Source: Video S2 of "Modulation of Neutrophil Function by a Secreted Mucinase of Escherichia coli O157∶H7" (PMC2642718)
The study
The authors ask whether StcE, a zinc metalloprotease secreted by the gut pathogen Escherichia coli O157:H7 and already known to cut mucin-type glycoproteins, acts on human neutrophils, and test the cells' adhesion, migration and oxidative burst.

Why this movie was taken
It is the StcE-treated, unstimulated sample in a set of six. The others are a human serum albumin protein control, a proteolytically inactive StcE mutant (E435D), and the same three treatments with interleukin-8 added. Neutrophils purified from the blood of healthy donors were plated on a fibrinogen-coated dish with purified StcE for 30 min at 37°C, then filmed with no chemoattractant gradient. The video legend gives 12.5 µg/mL protein; the methods give 8.33 µg/mL. Single panel, phase contrast, 20× objective, no fluorescent marker. One frame every 15 s for 10 min (41 frames). No clock or scale bar is printed in the frames.

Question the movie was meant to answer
How do neutrophils exposed to StcE, without added stimulus, move on fibrinogen, and what shapes do they take over 10 min?

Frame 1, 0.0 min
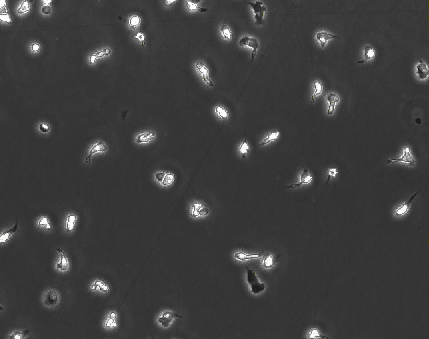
These are human neutrophils adhering to fibrinogen, 30 min into StcE exposure. Neutrophils normally grip fibrinogen through β2 integrins, chiefly Mac-1. Rac-driven actin assembly pushes out a broad front, while RhoA and myosin II contract the rear, the uropod, and peel it free. Large sialylated mucin-type proteins such as CD43 coat the surface, gather at the uropod, and sterically hold the membrane off the substrate. StcE cuts proteins of this class, so it could expose integrins, tighten adhesion or disturb rear release. With no gradient or added stimulus, the movie probes random crawling and shape.

Most cells have already attached and broken symmetry. Many have a thick, phase-bright body drawn out into a narrow, phase-dark process, and in the close-up several of these tails are about as long as the body. One cell is pulled into a triangle, as if anchored at several points. Only a few stay compact and round, and a few others are dark and flat, probably well spread, though damaged cells could look similar.

The tails are probably uropods still stuck to fibrinogen, but a still cannot tell rear from front, nor show whether anything is moving. Handling alone can also prime neutrophils, so these shapes cannot yet be credited to StcE.

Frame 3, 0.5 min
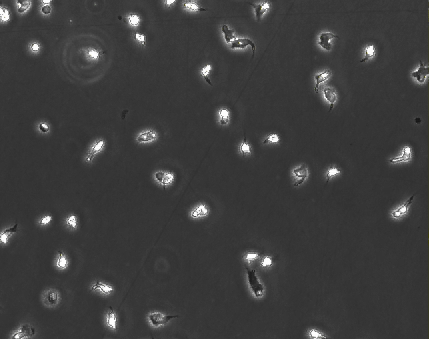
These neutrophils are actively remodelling, and many change shape far more than position, so protrusion and contraction are running faster than net travel. One cell at the centre of the right-hand group crawls about half its length, its broad end advancing and its tail following. Near the bottom, another cell's body extends away from a tail that barely moves. Both support the tails being uropods at the rear.

Rear release looks uneven. One long-tailed cell draws its tail in and spreads its body flat, whereas another keeps its tail tip fixed while its body pulls back and becomes compact. Actomyosin contraction against a persistent rear adhesion would probably do this. Several other elongated cells also shorten, and one compact cell flattens against its neighbour.

The large dark cells change outline, so at least those are alive, weakening the damage explanation. StcE-treated cells can clearly polarise and contract, but without controls, slow tail release cannot be credited to the enzyme.

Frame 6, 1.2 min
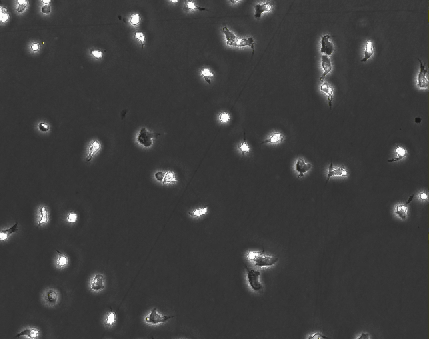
These neutrophils can crawl, but the rear lets go unevenly from cell to cell. In the column at upper right, the middle cell advances most of a body length in 45 s and its tail follows, while the cell below trails it more slowly. Its front closes on a flat neighbour, making a three-cell chain. That could be chance or, as a guess, neutrophil-derived attractant such as LTB4.

Others advance while still tethered. One pushes its front sideways while its rear stays as a thin strand wider than its body, probably anchored at both ends. Another gathers its body into a bright, compact mass but leaves its tail extended, so contraction there does not free the rear.

Spreading is fast and not synchronised: the rounded cell of the lower pair elongates and flattens within about 30 s, another cell darkens as it spreads, and one tall cell rounds up. Rear release is therefore possible under StcE but variable, and its cause remains open without controls.

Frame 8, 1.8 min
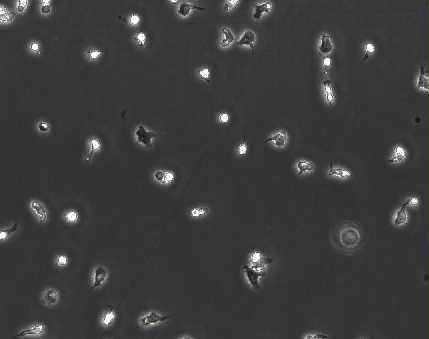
Rear adhesion under StcE looks strong: these neutrophils keep making tails, and their bodies move more readily than their tail tips. The cell anchored by a wide strand stretches its body away within 30 s while the upper half of the strand holds. The lower half fades from view, but it is so thin that fading alone does not show its anchor has failed. Near the lower left, a squat cell moves its body forward and leaves a new tail behind, as expected if its rear lags behind frontal protrusion.

Elsewhere contraction wins without release. The middle cell of the column balls up in about 15 s on a beaded tail, opening a gap from the cell below, so the three-cell chain was brief and gives little support for attraction. Contacts are also fluid at the top, where one joined mass resolves into two flattened cells. Toward the right edge, a compact cell shifts toward its neighbour's tail, perhaps towed by it or crawling.

A ringed, out-of-focus cell newly appears, probably drifting above the dish; whether it is settling or has detached is unclear.

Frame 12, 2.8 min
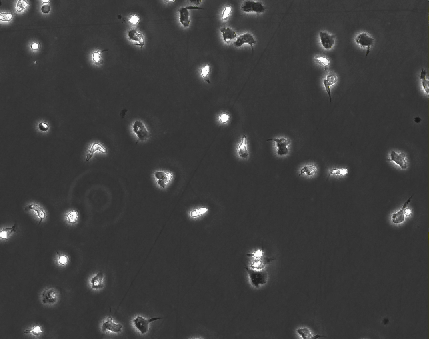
These neutrophils are pushing new fronts away from rears that still hold, and some become elongated as a result. The lowest cell of the upper-right column shows the sequence: its flat upper end expands, the body flows into it over about a minute, and the old rear thins into a tail whose tip barely moves. The compact cell beside the column spreads flat within 30 s, also keeping its tail. The cell with the wide rear strand shows the strand's lower half again in its old place, so that anchor probably held while it was too thin to see. Some fronts turn: two long-tailed cells extend sideways from their tails, probably as actin assembly shifts along the edge.

Other rears do let go: two cells absorb their tails, one within about 15 s. So release remains variable, while several compact cells hardly move at all.

At the right edge, the compact cell shifts along its neighbour's tail while the tail tip stays fixed, weakening simple towing. The ringed cell has left its place and similar faint rings come and go, favouring drifting suspended cells over detachment.

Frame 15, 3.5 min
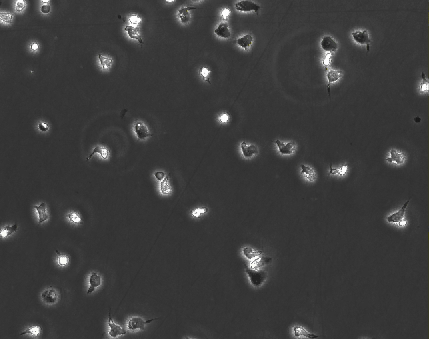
Rear release wins in several StcE-treated cells over this interval, so the tails look like slow steps in a crawling cycle rather than a fixed end state. In the right-hand group, one tall cell takes up most of its tail within about 30 s while its body spreads flat. Its neighbour's body moves away from its sideways tail, whose tip is also drawn inward, as expected if actomyosin contraction breaks rear adhesion. A bright cell at upper left loses its tail within 15 s, then flattens into a triangle.

Others stay anchored: the hooked cell gathers its body at one end and leaves a narrow tail with a fixed tip. At lower left, a cell darkens as it spreads within 15 s, then draws out a new tail.

The upper-right column rejoins as a three-cell chain, so contact there recurs, though it still does not demonstrate attraction. Near the top, one cell leaves one neighbour and meets another. Several compact cells barely move, keeping the behaviour mixed.

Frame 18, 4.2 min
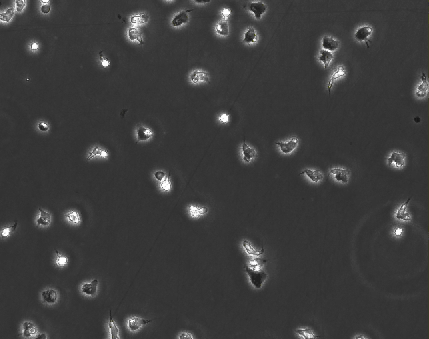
The StcE-treated neutrophils keep cycling between spreading, contracting and tail formation, and polarity itself proves changeable. At lower left, the cell that had just drawn out a tail absorbs it; within about 30 s its body occupies that side and a new tail trails opposite. Rho-driven contraction has probably relocated as a front formed at the old rear.

Shape is equally reversible. The triangular cell at upper left balls up within 15 s, then leaves a tail, while a compact cell near the middle flattens in about 30 s as its tail disappears. In the right-hand group, one cell absorbs its tail and spreads as two neighbours draw out new ones, so tails are replaced as well as lost.

The lowest cell of the upper-right column stretches away from a fixed tail tip, breaking the chain again and further weakening attraction. Toward the right edge, the compact cell moves clear of its long-tailed neighbour, so towing cannot explain this movement. It shows no front or tail as it goes, so it may be sliding passively over the dish. Several round cells remain still.

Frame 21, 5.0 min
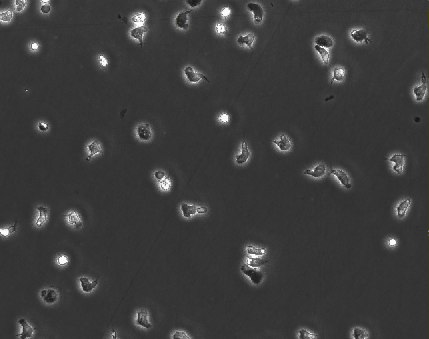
Several StcE-treated neutrophils build a new polarity while others lose their tails, so the crawl cycle continues. In the right-hand group, a broad flat cell narrows and advances over 45 s, leaving a tail whose tip holds near its neighbour. Its neighbour to the right also draws out a tail and front. A flat cell near the top centre turns polar within about 30 s, its front opposite its new tail.

The lowest cell of the upper-right column rounds up in the last 15 s, its tail shortened to a stub. A dark body slides past that tail's tip and on, but it came in steadily from the far side of the cell and turns from round to rod-like, so it is a tumbling free object, perhaps a red cell, and no membrane was visibly shed. A tall cell at the right edge absorbs its tail intact.

The compact cell there glides steadily, about two-thirds of a cell length per minute, while staying round, and a tiny speck drifts the same general way. Weak attachment and fluid drift fit better than crawling.

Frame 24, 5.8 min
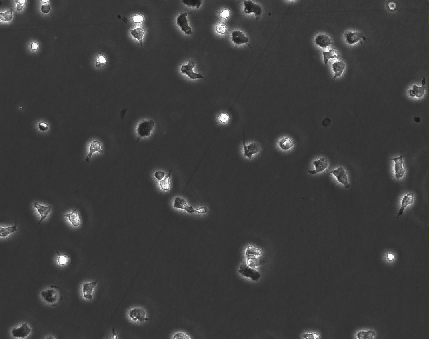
The StcE-treated neutrophils keep both halves of the crawl cycle going, making new tails and retracting old ones at once. Near the top centre, one cell spreads flat within 15 s, advances, and trails a new tail by the end. At the right edge, the tall cell that had absorbed its tail draws out a dark-tipped one at the opposite end, so it has reversed its polarity almost in place. In the right-hand group, one cell absorbs its tail over about 30 s and rounds up, while its long-tailed neighbour pushes its body sideways with the tail tip held, so adhesion there outlasts a change of front.

In the central pair, the flat cell moves off and stays linked by a thinning tail, stuck to its partner or to fibrinogen. The partner is a small oval body about half a neutrophil's length that has sat in the same spot since the start, perhaps a red cell or a cell fragment rather than a second neutrophil. The upper-right column re-forms its chain as its middle cell moves onto the lowest.

The dark free body and the round compact cell keep drifting the same way, as passive objects would. Several bright round cells stay put.

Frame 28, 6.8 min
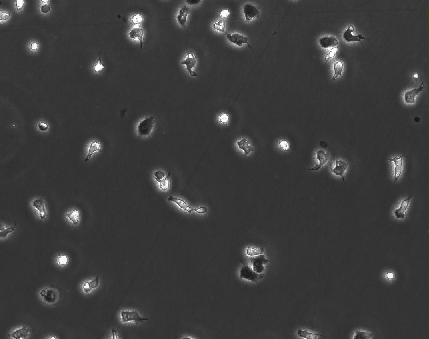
Even the most persistent rear anchors can fail: the StcE-treated neutrophil in the right-hand group, whose long tail had outlasted a change of front, loses it within about 15 s late in this minute, and its body shifts toward the old anchor. The shift is small, begins just before the tail goes, and continues afterwards, so renewed protrusion fits as well as elastic recoil. Its round neighbour to the right becomes compact within 15 s.

New tethers keep forming. The left cell of the nearby pair moves away from a fixed tail tip, and a cell near the bottom advances leaving its rear behind. At the right edge, one cell's dark-tipped tail broadens as its opposite end narrows, probably a second polarity reversal with protrusion restarting at the old rear.

The central pair's flat cell stretches thin yet stays linked. In the lower-centre cluster, the middle cell spreads flat from between its neighbours. The upper-right chain breaks again, while the dark blob and compact cell keep drifting together, supporting passive flow.

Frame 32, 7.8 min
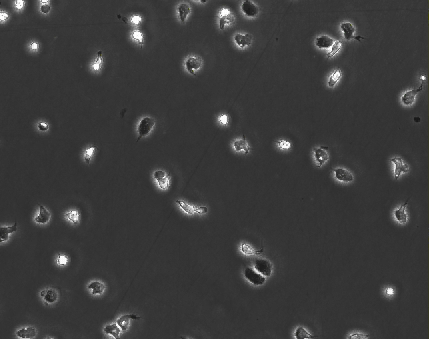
Rear release outpaces tethering this minute in the StcE-treated neutrophils, and it ends in different shapes. Near the top centre, two cells absorb their tails and spread flat, while a third balls up as its tail shortens. In the right-hand group, one cell draws in its tail; its neighbour narrows to two trailing prongs, loses both within 15 s, then advances as a smooth oval. Probably actomyosin contraction broke both rear contacts together.

Tethers still form: the upper cell of the lower-centre cluster moves off, leaving a tail. In the central pair the flat cell's far end withdraws toward its partner, so here the outer end yields and the link holds.

At the right edge, the suspected polarity reversal is now clear: the former tail end is a rounded body with a thin tail opposite.

The dark blob stops against a neutrophil while the round compact cell drifts on, so contact probably caught a passively carried object.

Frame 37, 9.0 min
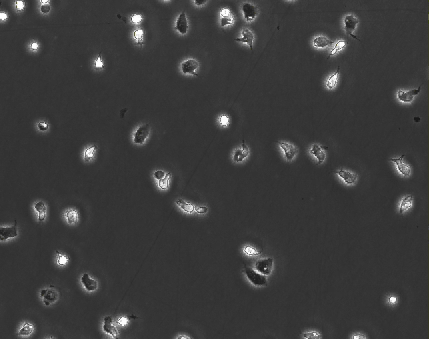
These StcE-treated neutrophils switch quickly between compact and polarised states, with tail-making slightly ahead of release in places. In the right-hand group, the cell that had balled up spreads flat within about 30 s, then shows a front opposite a short new tail, so compactness is a reversible phase of a live cell. Near the right edge, an angular cell pushes one broad front away from a forked rear whose prongs persist, probably two adhesion sites releasing late. The lowest cell of the upper-right column reverses almost in place: the tail that pointed away from the chain is gone, and a new one points back at it.

Elsewhere adhesion at the tail outlasts that of the body. The tailed cell below the forked one thickens its tail, then becomes a smooth oval displaced toward the old anchor; a dark cell above the central pair also moves toward its vanished tail. This could be elastic recoil or renewed protrusion from the old rear.

One bright round cell shifts slowly without changing shape, as expected if weakly attached; several others stay still.

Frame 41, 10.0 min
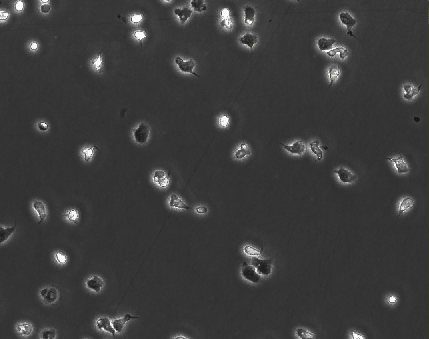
The StcE-treated neutrophils end the movie still able to polarise, release and repolarise. The lowest cell of the upper-right column absorbs its tail by 9.5 min, rounds, and grows one on the opposite side by 10 min, its second reversal, probably because Rho-driven contraction moved to a new rear. The oval cell below the forked one likewise puts out a tail on the side where its front had been. The column's middle cell spreads and then arches into lobes.

In the central pair, the flat cell breaks contact with the small oval body by 9.5 min and moves off a short way. Its tail still points toward that body across a gap, so fibrinogen probably now holds it. The forked cell near the right edge shortens one prong to a blunt corner while the other holds, as expected of adhesions failing independently. Near the bottom, a bright compact cell flattens and elongates within about 30 s.

At least one compact cell stays round from first frame to last, but most others change shape. Across 10 min, these cells remodel vigorously yet move typically about a sixth of a cell length in 2 min, with tails repeatedly lagging. That is consistent with stronger adhesion after mucin cleavage, but only comparison with the albumin and E435D samples could credit StcE.

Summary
Neutrophils crawl by pushing out an actin-rich front while myosin II contracts the rear and β2-integrin contacts with fibrinogen let go. In this StcE-treated sample, most cells are already polarised at 0.0 min, many with a narrow tail. Throughout, cell bodies advance or change shape while several tail tips stay fixed, so the rear often lags. Tails are also absorbed and replaced from the first minute on, so tethering is a reversible step rather than an end state. Polarity changes too: cells rebuild a front at a former rear around 4.2, 5.8, 6.8–7.8, 8.0 and 9.5–10.0 min, two of them more than once and almost in place. A long-held tail fails near 6.5 min. Near the centre, one cell stretches while linked to a small fixed body (6.8 min), then separates by 9.5 min. A round cell near the right edge drifts passively and slows to a stop. StcE is known to cut CD43 and CD45 on neutrophils (PMC6222108); that this exposes integrins and holds the rear is a guess.

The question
Without added stimulus, many neutrophils on fibrinogen remodel vigorously but travel little: typically a sixth of a cell length in 2 min, and rarely more than one length in 10 min, with little shared direction. They alternate among compact, flat-spread, tailed and occasionally multi-anchored shapes. The 0.0 min frame shows the long tails; 1.8 and 4.2 min show cells balling up, spreading and replacing tails; 6.8 min shows a stretched, linked cell; 10.0 min shows flat, tailed and round cells together. Beside the unstimulated control movies, the tails stand out: in crops scored without knowing the sample, a clear tail was seen in 17 of 39 for StcE, 0 of 39 for albumin and 1 of 39 for E435D. That fits an effect of the enzyme's cutting activity. Low travel does not separate in the same way: albumin-treated cells move about one length in 2 min, but E435D-treated cells move as little as StcE-treated ones. Catalytically inactive StcE still binds mucin-domain proteins (PMC9209528), so binding might slow cells. One movie per treatment cannot exclude dish or donor differences.

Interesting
1. Flat cells become commoner: those with a dim, spread interior rise from about a quarter to nearly half between the first and last 2.5 min. The albumin and E435D cells flatten too, but less (25 to 34% and 18 to 26%), so plating time explains part of it. Confidence is moderate. Interference reflection imaging of contacts in replicate dishes would test whether adhesion strengthens.

2. Several cells restart protrusion at an old rear. Contraction against a held tail may reset front–rear signalling. I am confident of the reversals, but not the mechanism. In mouse neutrophils, loss of filamin A lowers RhoA activity, leaves long tails and raises adhesion to fibrinogen (PMC3808352), so weak rear contraction could also hold tails. Rac and RhoA reporters, myosin inhibition and β2-integrin blockade would test it.

3. Left of centre, a neutrophil changes shape yet remains beside a small, dark, round body throughout; a second leaves a similar-sized body only after 9 min, and a third catches a drifting dark body near 7 min. These may be red cells, and stripping of surface mucins could favour such contacts, though an albumin-treated cell also touches one. The contacts are clear; identity and cause are speculative. Glycophorin and CD43 staining, plus contact lifetimes with active and inactive StcE, would test it.

